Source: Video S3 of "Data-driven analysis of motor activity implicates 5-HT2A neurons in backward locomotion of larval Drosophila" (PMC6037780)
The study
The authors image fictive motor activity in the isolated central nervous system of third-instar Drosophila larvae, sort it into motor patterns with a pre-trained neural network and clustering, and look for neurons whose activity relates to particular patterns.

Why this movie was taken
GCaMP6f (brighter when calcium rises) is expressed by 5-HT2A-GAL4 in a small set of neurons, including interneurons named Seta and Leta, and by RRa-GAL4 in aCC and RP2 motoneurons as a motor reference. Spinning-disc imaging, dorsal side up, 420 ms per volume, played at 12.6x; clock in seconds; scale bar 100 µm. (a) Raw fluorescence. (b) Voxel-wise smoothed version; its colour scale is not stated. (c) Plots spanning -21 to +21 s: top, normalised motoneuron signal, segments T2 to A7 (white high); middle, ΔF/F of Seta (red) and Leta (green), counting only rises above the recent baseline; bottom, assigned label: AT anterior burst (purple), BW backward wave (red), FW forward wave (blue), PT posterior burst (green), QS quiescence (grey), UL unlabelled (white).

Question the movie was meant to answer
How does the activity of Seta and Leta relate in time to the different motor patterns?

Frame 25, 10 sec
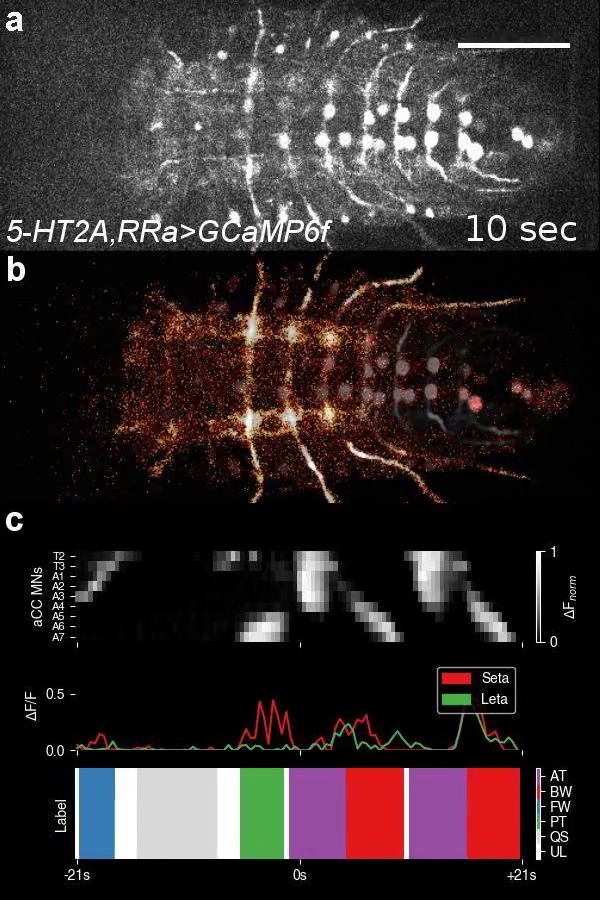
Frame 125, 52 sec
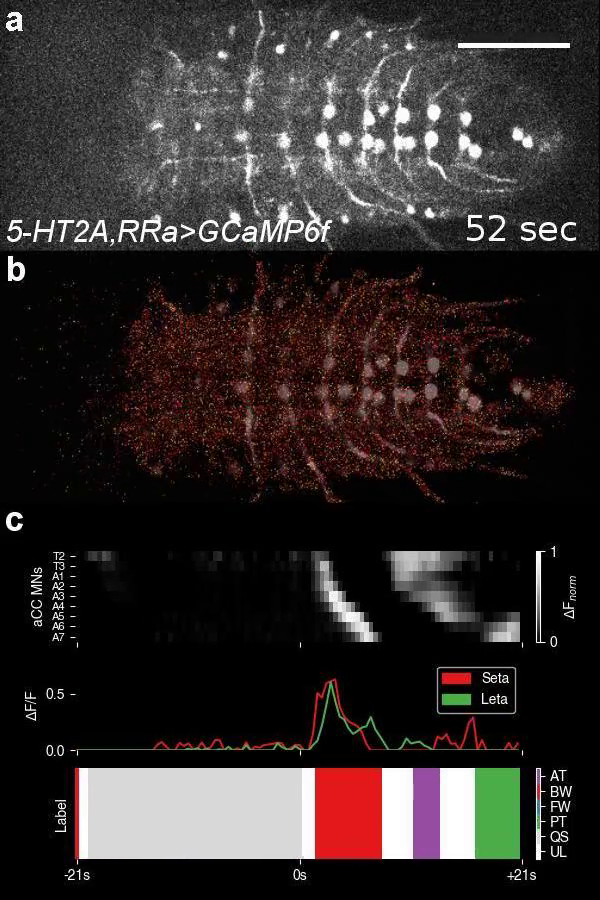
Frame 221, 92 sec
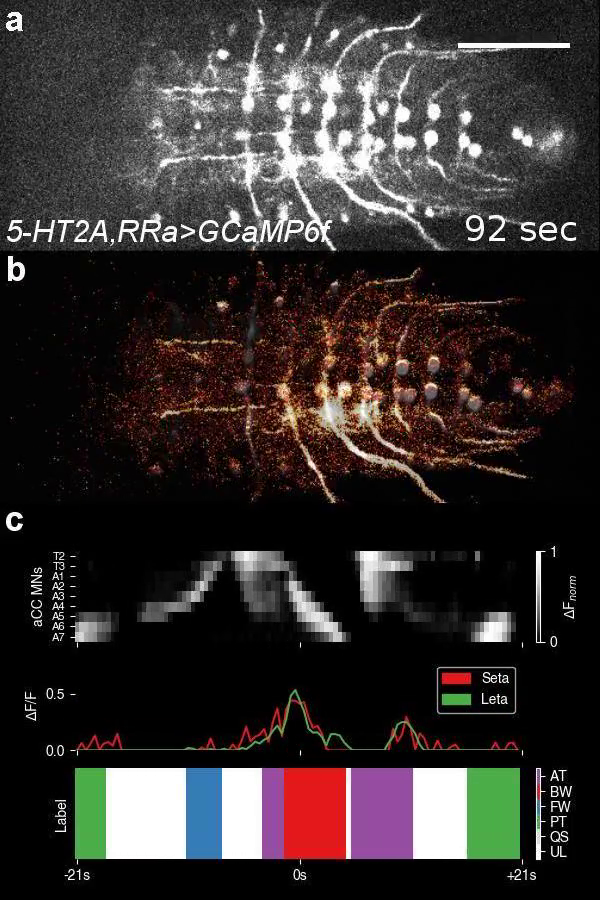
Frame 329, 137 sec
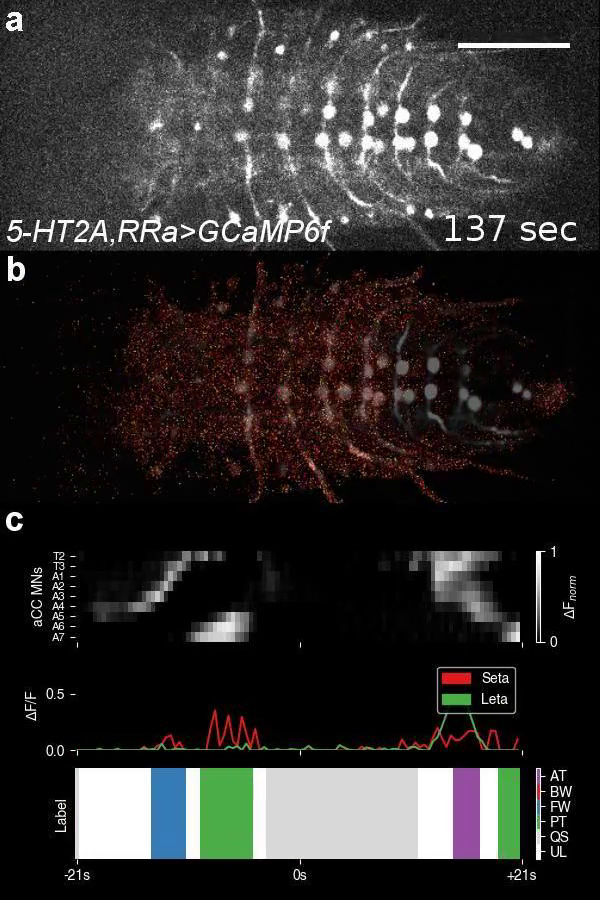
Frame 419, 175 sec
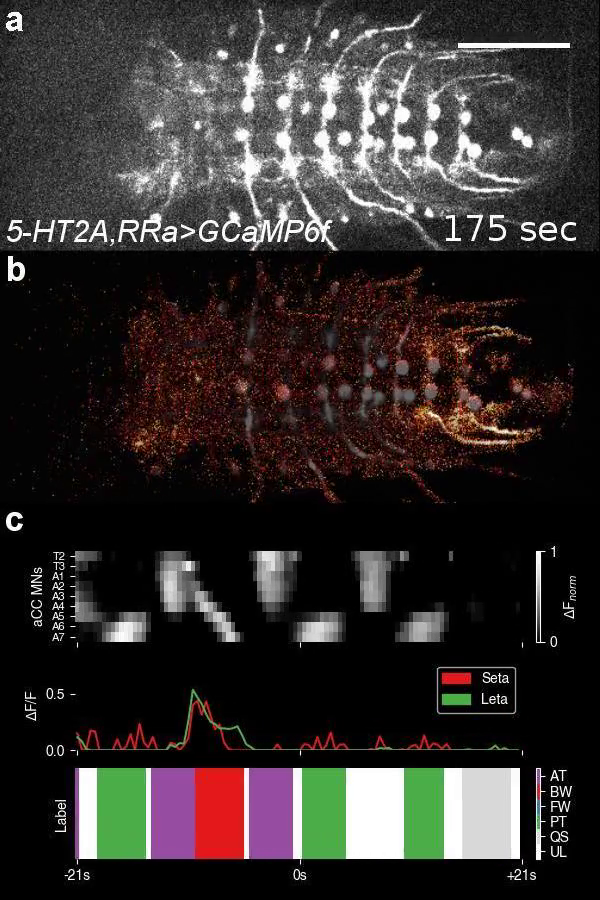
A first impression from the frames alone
Lingering or renewed thoracic firing at the end of an anterior burst may mark bursts that convert to backward waves and recruit Seta and Leta. Frames: in the bursts before the waves near 16, 26, 165 and 215 s, signal in T2-T3 outlasts or returns after A1-A4 dim, seen as a bright thoracic block at the end of the burst. Seta and Leta rise at about that moment. The burst near 99-102 s also has a long T3 tail and modest rises in both neurons, yet only faint spread into A4-A5. The bursts at 171-174, 181-184 and 221-225 s lack a comparable strong T3 tail and drew almost nothing. Inference: the interneurons may follow a thoracic ignition step that commits the cord to tail-ward propagation, rather than the travelling wave itself. This could explain why some anterior bursts recruit them and others do not. The 61-67 s spread is a possible counterexample: long thoracic activity with little Leta. The number of bursts is small.

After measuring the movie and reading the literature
Thoracic "tail" comes largely from one fibre
In this one nerve-cord movie, the thoracic signal that seems to rebound before backward waves comes largely from one small branched fibre of unknown identity beside the Leta cell, so it is not good evidence that renewed thoracic motor firing triggers the wave.

First, what could not be tested: the authors' exact regions of interest are not available, the structure described below has no cell identity, and no second recording of this line exists among the movies. All counts are from one preparation.

The movie asks when Seta and Leta, two interneuron types that favour backward crawling, become active. The first reader proposed that thoracic motor signal lingering at the end of an anterior burst marks a step that commits the cord to a backward wave and recruits these cells.

A lingering signal exists, in T3 but not T2. Rebuilding the plots gives five rebounds and one shoulder. Bursts leading straight to a wave have tails in 5 of 5 cases and 5 of 6 failures lack one, after correcting one label by hand; as coded, the test gives p=0.75. The largest tail of all, at 100 s, made no wave, and the wave at 229 s has no visible T3 signal.

The measure itself contributes. Values are relative to the preceding 16 frames and the brighter side is kept, so segments that have just fired look dark when they fire again; raw A2 does rise again as several waves begin.

The pixels show a further source. Difference images put the rebound in one branched structure beside the Leta cell body, within Leta's correlation map. It brightens in 10 of 10 first-peak Leta events, including two without a labelled backward wave, and stays near rest in 3 of 3 forward waves and 3 of 3 burst ends that recruit neither cell. Masking it removes the rebound on that side in 4 of 5 events; two of those four were used to draw the mask, so the independent score is 2 of 3, with a bump remaining at 101 s.

Several measurements count against a simple cross-talk account. The fitted region gives about half the plotted amplitude and peaks one frame late at 165 s. Raw T3 neuropil on the other side also rises again at most wave onsets, so some genuine motor activity is present. The structure leads Leta's axon and soma, fades sooner, misses a later Leta rise near 222 s, and ignores Seta's activity in posterior bursts. It may be a Leta branch, another neuron or a backward-linked T3 motoneuron.

In S1 and S2 no comparable tail appears, even before waves. The paper reports burst-to-wave coupling and Seta/Leta averages, and Fig. S4d appears to plot the start of this recording, but I found no mention of the tail. Pulver and colleagues already place backward-wave onset in the thorax, report failures, and show waves surviving thoracic ablation. What remains is a caution about the T3 row and one unidentified structure.

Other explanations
1) Thoracic ignition step (first reader), about 8%. For: 5 of 5 directly converting bursts have tails, 5 of 6 failures do not; panel T3 peaks a frame or so before Leta. Against: largest tail at 100 s made no wave; waves at 229 s and others have none visible; T2 falls; not seen in S1/S2; rebound largely lost with one structure masked.
2) The structure is a T3 motor root or dendrite recruited mainly at backward-wave onset, about 25%. For: lies at segmental spacing between T2 and A1 roots, extends laterally, correlates moderately with T3, switches off as A2's wave passes. Against: near rest in 3 of 3 forward waves and 8 of 11 burst main phases.
3) Leading edge of the ordinary backward wave riding on the decaying burst. Real: raw T3 on the other side and A2 re-rise. A contributor in perhaps half of the events; it does not explain the 101 s event, and at 165 and 215 s it comes a frame or more after the panel T3 peak.
4) Longitudinal Seta/Leta axons crossing the ROI: measured; removing them as well changes the left-side curve little.
5) Noise, movement or splice: unlikely; the structure recurs at the same pixels about 7-14 noise units above rest in 10 events; kymograph scrolls uniformly.

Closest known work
PMC6037780 (source, opened) is nearest for the cells: Seta/Leta in backward waves and AT-BW coupling. Different: no T3 tail or cross-talk discussed.
PMC4637366 (opened, passages) is nearest for the ignition idea: backward waves start in thoracic segments; no wave followed 12 +/- 15% of synchronous anterior events; backward waves persist after thoracic ablation, against an obligatory thoracic step. No Seta/Leta.
PMC4918770 (opened, passages): thoracic hot spots peak at initiation and termination of backward waves; no failed-burst comparison.
PMC6097840 (opened, passages): MDN triggers backward waves without persisting, via A18b and a thoracic descending neuron.
Left as new: only a caution on the T3 row in this line, and one unidentified T3 structure in one recording.
PMC9018013, PMC7605633, PMC12088524 found by search, not opened.

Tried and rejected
Segment-wide T2-T3 lingering: rejected, T2 falls. Longitudinal axons as main source: rejected on the left side, removing them changes little. First ROI fit put T3 at x=238, near A1; refit including tail windows gave x=208, so the ROI position is model-dependent. A broad off-axon mask missed the structure. The automated conversion rule mislabelled the 23.5 s burst. One alternative right-side ROI (y=170) shows small rises at 26 s (3 to 17) and 90 s (0 to 15), the latter gone once axon pixels are removed. Panel a is 8-bit display data with partial saturation, so Leta soma timing is weak. A check failed on memory.

